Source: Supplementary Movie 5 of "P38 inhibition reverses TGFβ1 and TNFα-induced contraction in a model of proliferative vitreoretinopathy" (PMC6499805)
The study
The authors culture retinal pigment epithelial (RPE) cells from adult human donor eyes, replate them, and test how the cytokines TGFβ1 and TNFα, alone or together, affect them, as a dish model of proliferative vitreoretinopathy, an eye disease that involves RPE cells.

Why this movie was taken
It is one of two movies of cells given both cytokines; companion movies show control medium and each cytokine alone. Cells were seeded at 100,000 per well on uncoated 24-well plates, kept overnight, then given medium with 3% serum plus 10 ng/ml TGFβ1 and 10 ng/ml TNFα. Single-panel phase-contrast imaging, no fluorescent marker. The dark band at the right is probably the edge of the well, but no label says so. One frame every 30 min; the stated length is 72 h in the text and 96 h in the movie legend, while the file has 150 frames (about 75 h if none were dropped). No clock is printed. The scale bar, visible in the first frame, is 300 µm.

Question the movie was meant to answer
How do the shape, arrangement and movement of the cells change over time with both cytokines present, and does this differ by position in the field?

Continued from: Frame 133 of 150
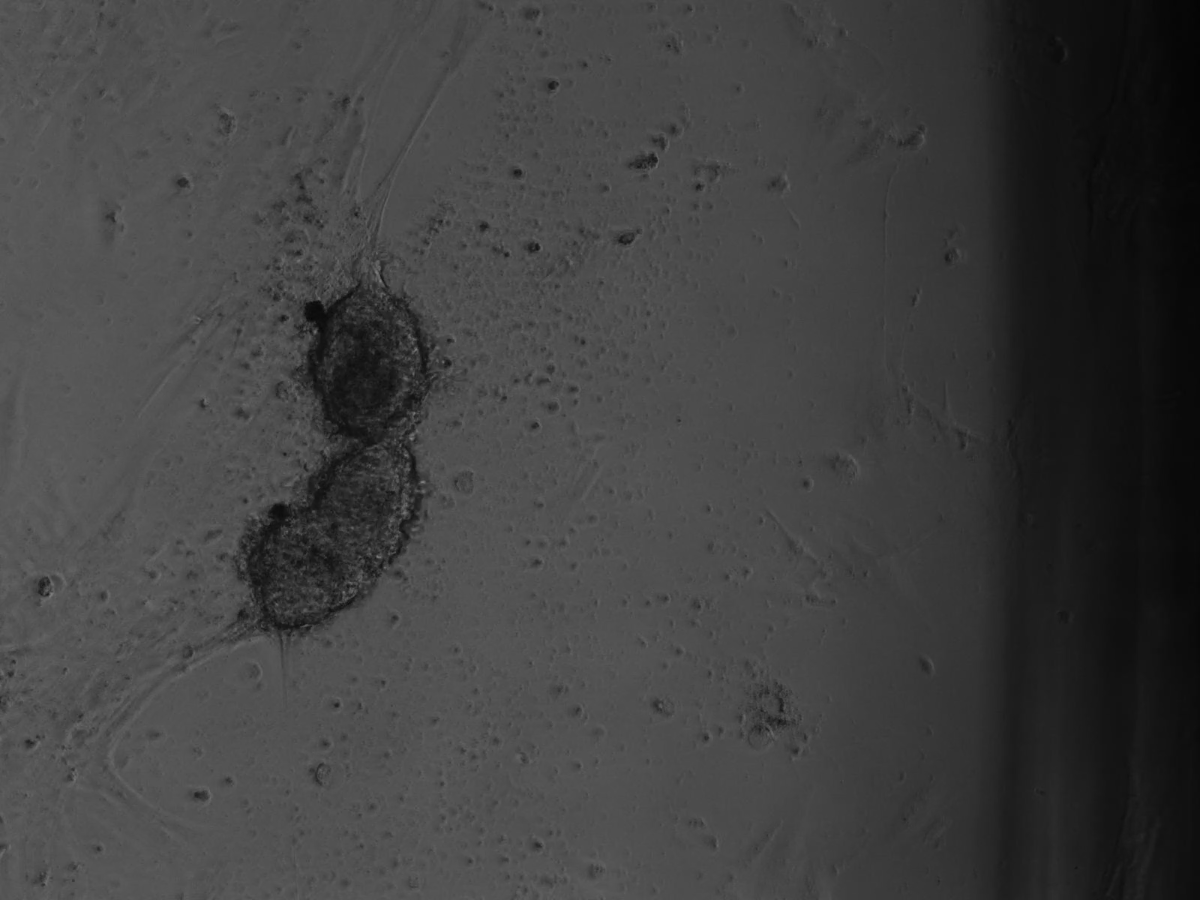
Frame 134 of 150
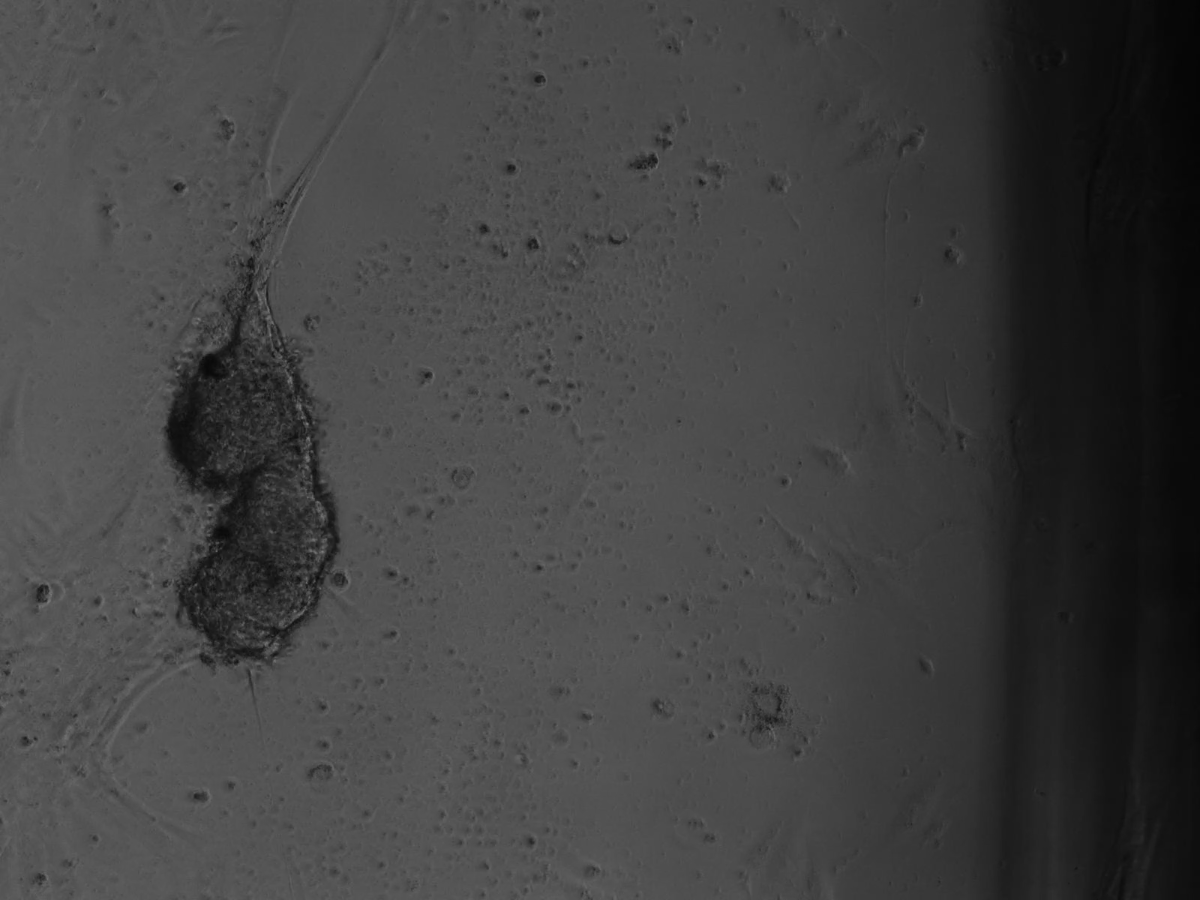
The joined RPE aggregates lurch inward as one chain between 66 and 66.5 h, probably because the inner cell layer holding them is itself retracting. The spheroid travels about twice as far as the fused mass, so the chain swings around its better-held lower end, where the broad strand and its smooth arc persist. The spheroid's splayed strands gather into one long, tapered bundle that has also shifted inward, and the oblique cell streams beside it lose definition. This suggests that their attachments slipped or tore and were drawn together, releasing stored actomyosin tension; the break itself is not visible.

The junction now closes unevenly. A continuous margin runs from the bundle down the edge-facing side of both bodies, while the inner-side cleft remains deep. Tension along this outer side probably holds it straight and brings the surfaces together, but full merging is not shown. The spheroid's dark centre gives way to a dark inner flank, which fits tilting or redistributed thickness and weakens any reading of it as a dead core.

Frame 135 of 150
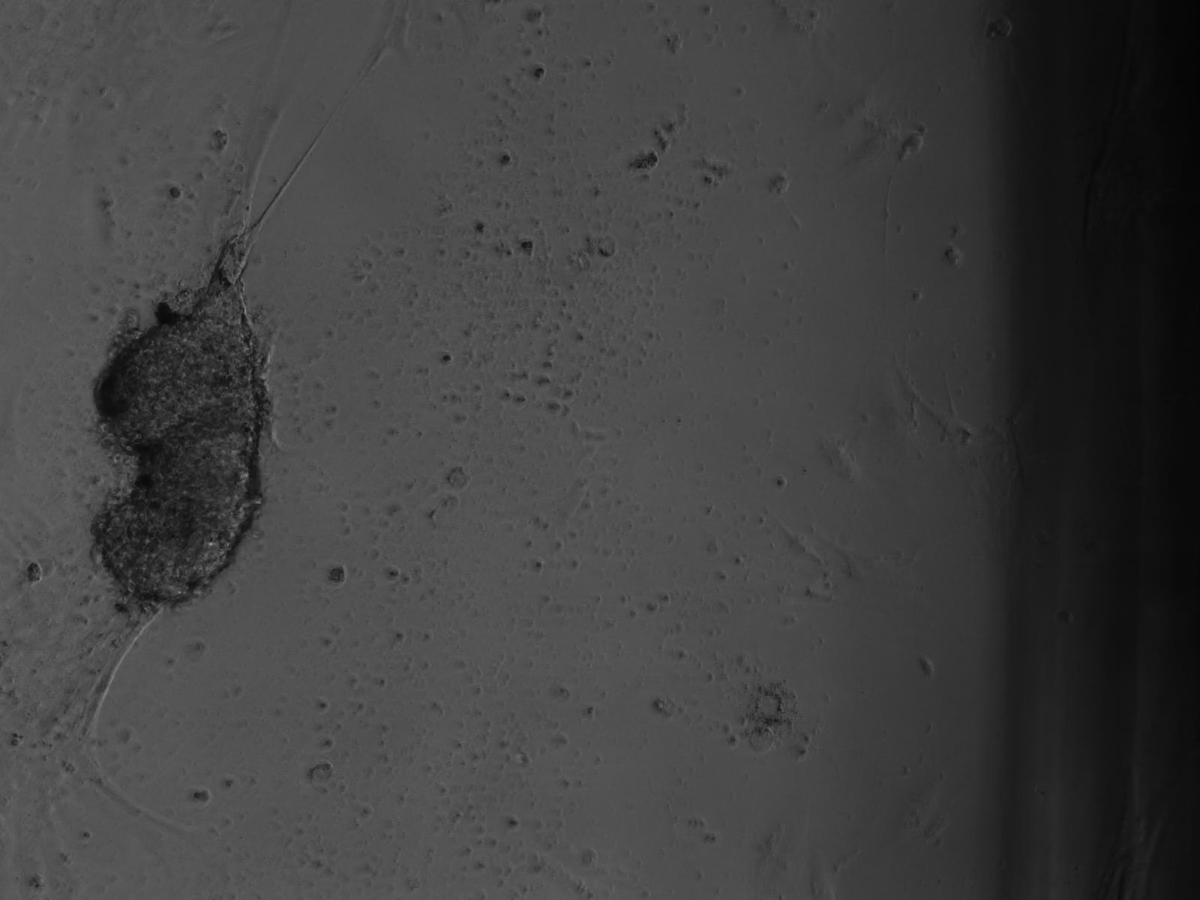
The joined RPE aggregates recoil inward again and shorten along their shared axis between 66.5 and 67 h, so they are moving and coalescing together. Both bodies shift toward the inner layer and toward the upper bundle. This time the fused mass travels somewhat farther than the spheroid, so the lower end I called better held has also given way, at least partly. Its short tail stub is gone, while the strand beside the smooth arc follows it and becomes a sharper, straighter line, probably bearing more load.

At the other end, the tapered bundle shortens at its base and thins to a few fine threads, as its material is probably drawn into the spheroid or its links slip.

The inner cleft opens from a narrow slit into a broader, shallower notch while the outer margin stays continuous, which fits actomyosin tension packing cells into the junction. Both lobes remain distinct, so fusion is incomplete. The spheroid's dark inner flank persists.

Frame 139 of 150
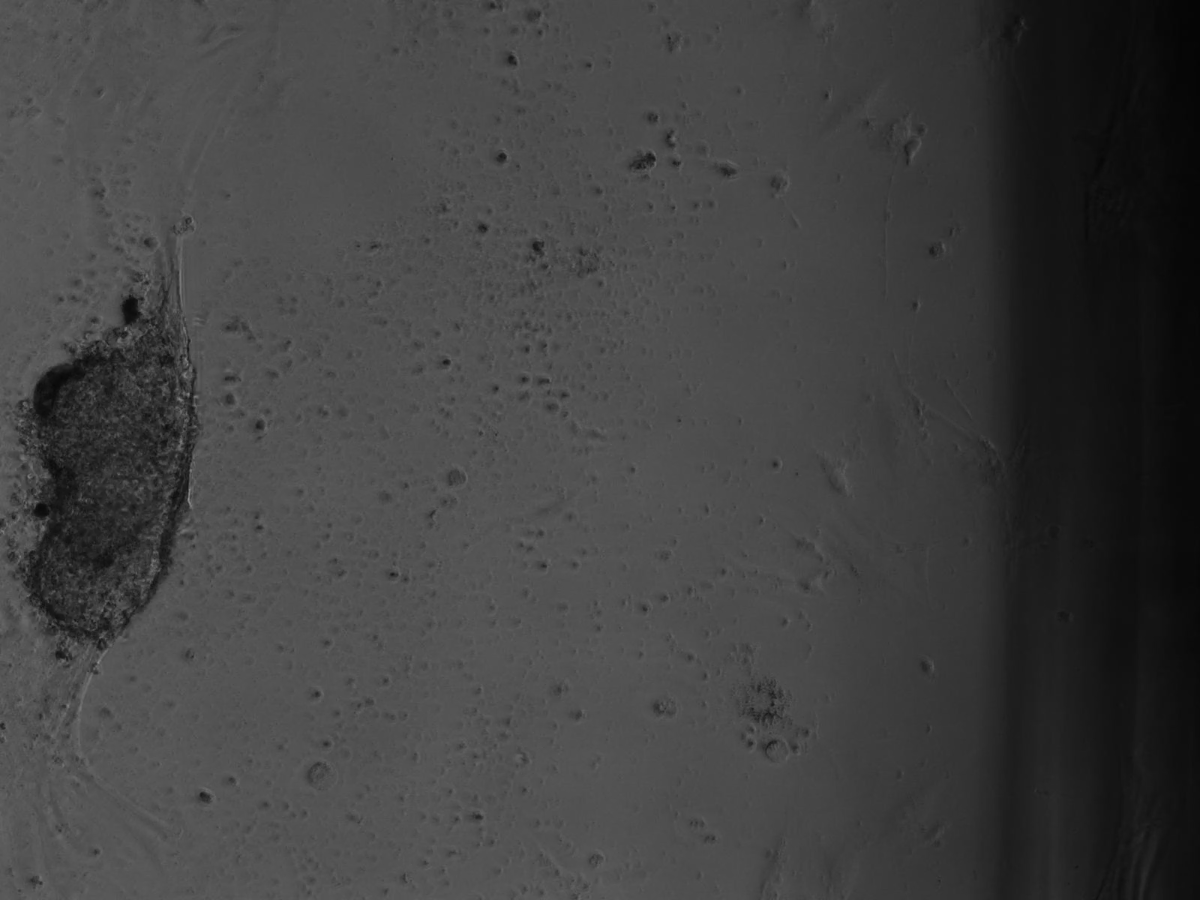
The joined RPE aggregates keep retreating inward while merging into one body, in steps that again follow the loss of anchors. They slow to about 15 µm between 67.5 and 68 h, then accelerate, with a large step of about 60 µm in the last half hour. The edge-facing flank meanwhile holds a thin process whose tip stays nearly fixed on the plastic while its body withdraws, so the process is drawn out; by 69 h it is gone, as that step occurs. This fits a temporary adhesion yielding to actomyosin tension.

The fine threads at the upper end gather into one taut band, which from 68.5 h carries a small round body. A fainter strand continues beyond that body toward the streaks of the inner layer, so the link is thinned but probably still holds. The lower strand and arc shift inward too, with streaks fanning below, suggesting that the layer beneath is being drawn along.

The inner notch becomes shallower and the dark seam between lobes fades, so coalescence advances, but the body stays elongated.

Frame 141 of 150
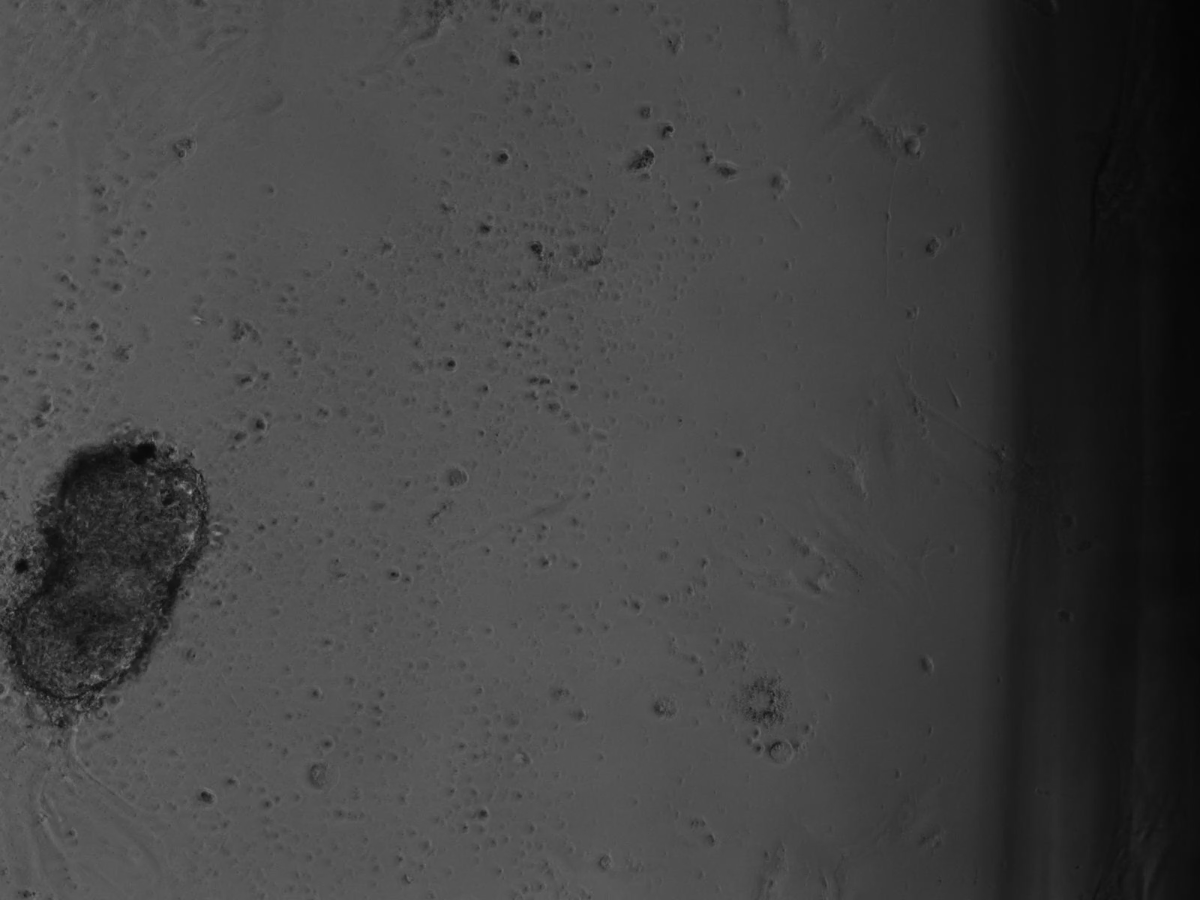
The joined RPE aggregates slide toward their lower anchor as the upper one stretches and then fails. At 69.5 h the upper link is a longer, single taut thread, and the small round body on it has moved away from the aggregate. By 70 h the thread is gone and that body has moved farther away, so it was probably held by the inner layer and sprang back with it.

The aggregate advances as much before the release as after, so pull from the shortening lower strand, probably actomyosin-driven, must contribute. Its upper end travels about one and a half times as far as its lower end, and the trailing dark clump, probably the heavily pigmented cell picked up from the inner layer, is drawn against the surface. The mass shortens by roughly 100 µm, but both lobes stand out again and the edge-facing margin bulges, as expected once end-to-end tension drops; fusion remains incomplete.

A ragged cell group with a tapered process also enters at the upper field boundary, so other cells remain mobile.

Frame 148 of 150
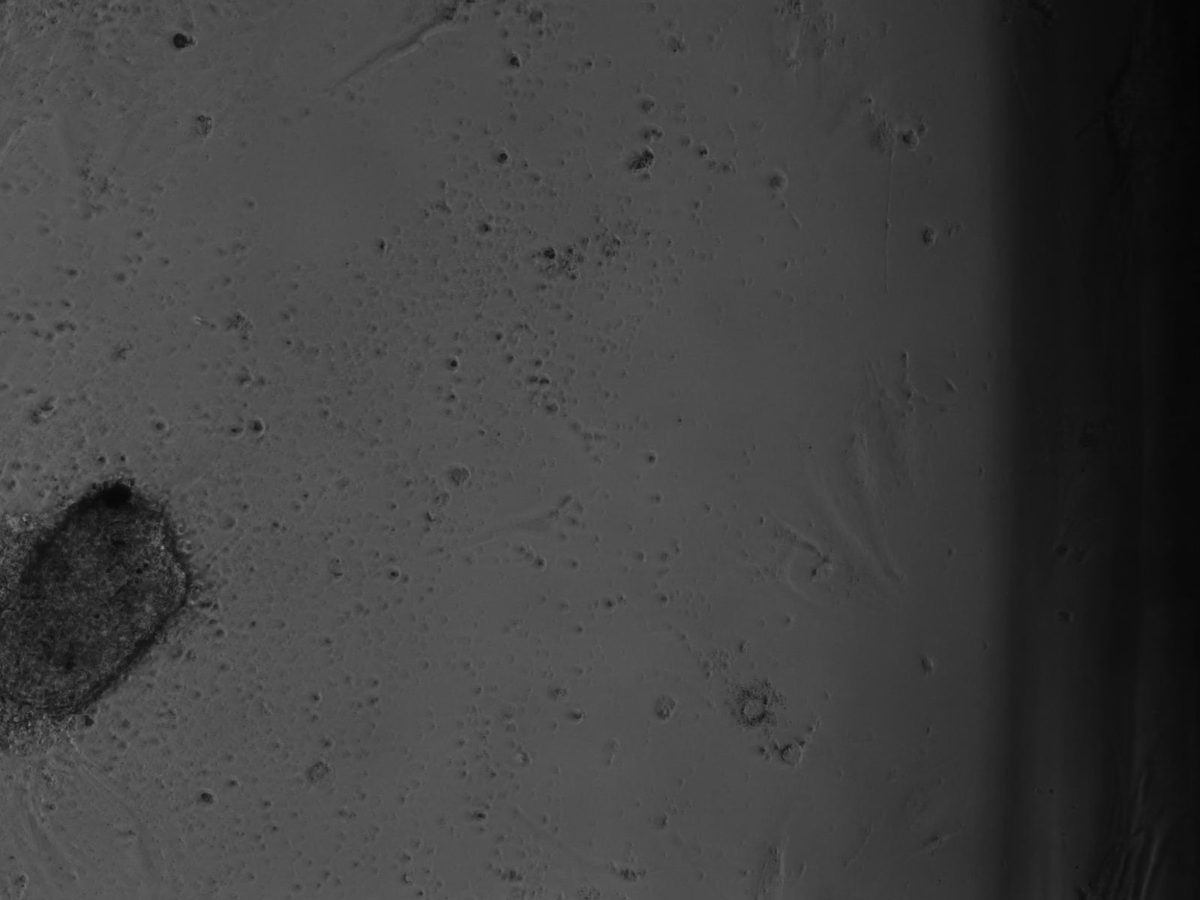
The joined RPE aggregates are now coalescing into one oval body, with slow creep replacing the earlier jumps between 70 and 73.5 h. Their inner notch becomes shallower by about 72 h, before that flank leaves the field, and the seam between lobes fades. The edge-facing waist straightens too. With the upper thread gone, actomyosin tension and cell rearrangement can probably round the mass with less opposition, although complete fusion cannot be judged from the part still visible.

The upper end and its dark clump move steadily toward the lower end, but the edge-facing flank hardly shifts until the last hour. It is drawn into a blunt corner fringed by short processes or small cells, perhaps a weak, renewed adhesion resisting the pull.

Individual cells left outside remain active: the ragged group at the upper boundary extends a long process inward, and spindle cells near the edge lengthen across cleared plastic. Contraction has therefore not taken in every cell, nor killed all those left behind.

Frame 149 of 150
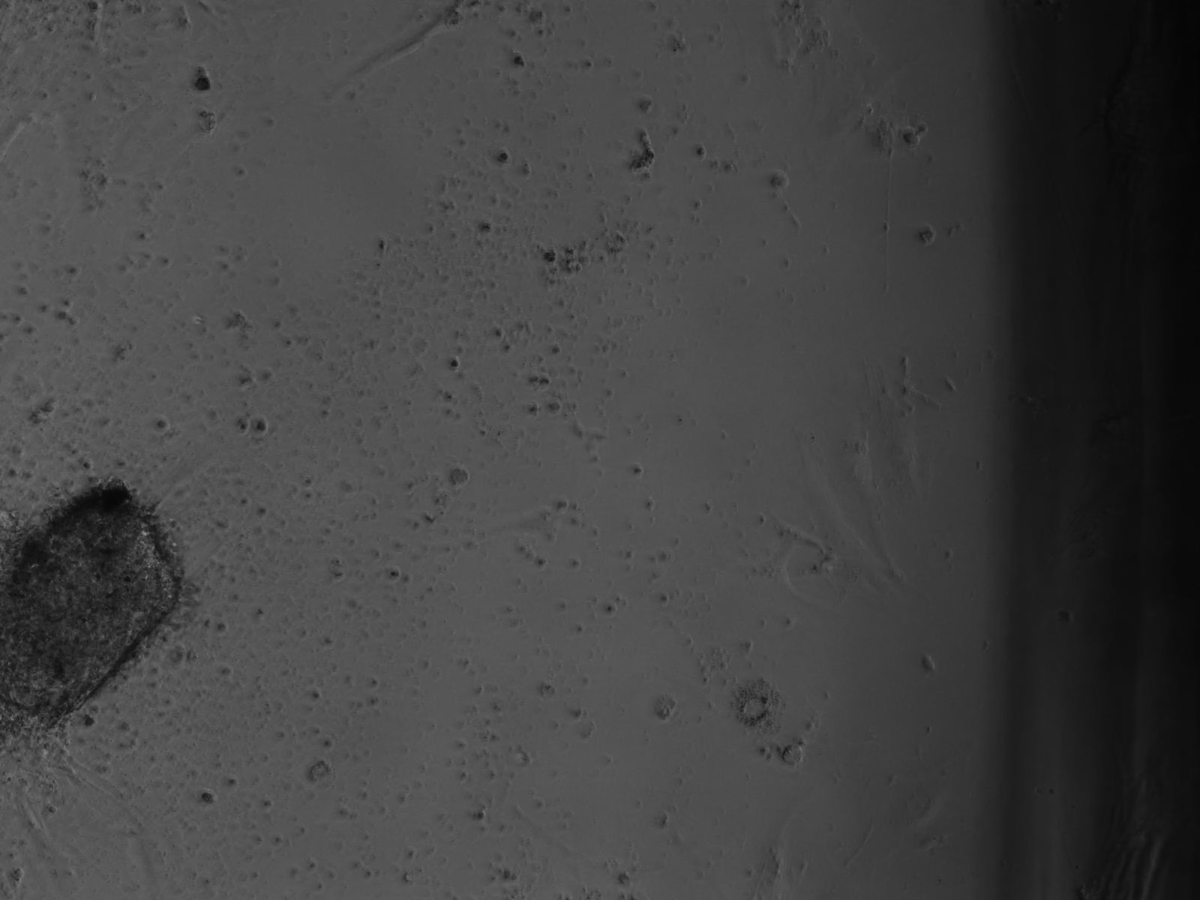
The joined RPE mass is still compacting slowly. Between 73.5 and 74 h, its edge-facing flank draws inward slightly while its upper end and dark clump stay nearly in place. This reverses the earlier pattern and makes the visible part a little narrower. The lower edge-facing margin becomes a straighter, sharper line and pulls away from a small dark body that stays put, so the tissue is moving rather than the stage. Cortical actomyosin tension probably draws this margin taut.

Fine streaks reaching from the upper flank and blunt corner across the plastic become clearer. They may be newly extended processes or adhesions drawn out as the flank retreats. Either would fit weak anchorage that slows the mass without stopping it.

A rounded dark body in the upper inner area moves next to a small clump while its neighbours stay put, so it is probably loosely attached. The spindle cells near the edge and the inward-reaching process change little.

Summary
Adult human RPE cells given TGFβ1 and TNFα changed from separate, motile cells into a contractile tissue that tore itself off the plastic. Over the first 9.5 h, cells crawled individually at up to about 9 µm per hour. By 19 h some lay in local streams of spindles, and alignment across the edge band rose from about 24–29 h. From about 25–30 h, free margins opened beside the probable well edge, and cells gathered into two dense clusters by 38 h. The tissue between them thinned and broke by 47.5 h, leaving compact aggregates. These moved inward in jumps, often as visible anchors were lost. A third aggregate fused with the lower one around 60 h, and the upper joined them at 66 h. A heavily pigmented cell of the inner layer met the upper aggregate at about 60 h and was probably carried along. By 74 h an oval mass was leaving the field, most of the plastic behind it was cleared, and a few spread cells remained.

The mechanism is probably actomyosin tension, transmitted through cell contacts and matrix, exceeding adhesion. Neither molecular activity nor force was measured. Times assume no dropped frames; the last frame is blank.

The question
The movie answers partly. Shape and arrangement change clearly: separate ovals and spindles (frame 1) become local streams (39), edge clusters (77), tethered aggregates (96), a fused pair (122), a chain (134) and one compact mass (149). Movement changes from individual crawling to collective retraction in steps, then slow creep. Position matters in this field: cells near the probable edge detach and cluster first, while inner cells stay flat and streaming, with gaps opening there only from about 48–50 h and no separate inner aggregate seen. However, the edge was denser from the start. In the second movie with both cytokines, where no well edge is in view, cells also gather into granular clusters, with gaps between them from about 38 h and one dense mass by about 60 h, so an edge is not required. In the single companion fields, control cells fill the plastic, and cells with either cytokine alone form layers of elongated cells; none makes an aggregate. This fits a joint effect, as reported for an RPE line given TNFα and TGFβ2 (PMC5515442), but one field per condition is not a statistical test.

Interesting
1. Aggregates often jump as a tether disappears (frames 117, 119, 128): the lower one moved about 80 µm, 50 µm and 90 µm in those half hours, against 5–20 µm in most quiet ones. Anchorage failure may set the pace more than migration does. I am fairly sure of the association, but less sure of cause at half-hour sampling, and at 70 h the mass advanced as far before a release as after. Laser-cutting single tethers, with and without myosin inhibition, and traction-force imaging would test it.

2. Joined aggregates keep two lobes for hours, and their notches reopen before rounding (128, 133, 141). They may behave as partly solid bodies, stiffened by matrix or held apart by end-to-end tension. In other work, RPE spheroid fusion also departs from simple liquid-drop behaviour (PMC7387529). I am moderately sure of the reversals and unsure of the cause. Fusion assays with freed aggregates, collagenase and fibronectin/collagen staining would separate these explanations.

3. Some cells escape contraction and lengthen across cleared plastic, while many small bodies litter the cleared ground (134, 149). The spread cells could be less coupled or less cytokine-responsive; the bodies could be dead cells, blebs, pigment or matrix remnants. I am confident both exist, not what they are. A companion movie shows a mass flattening after a p38 inhibitor is added, so masses may hold living cells whose compact state needs ongoing signalling. Live/death dyes, SMAD, NF-κB and p38 reporters, and cadherin and matrix staining would help.

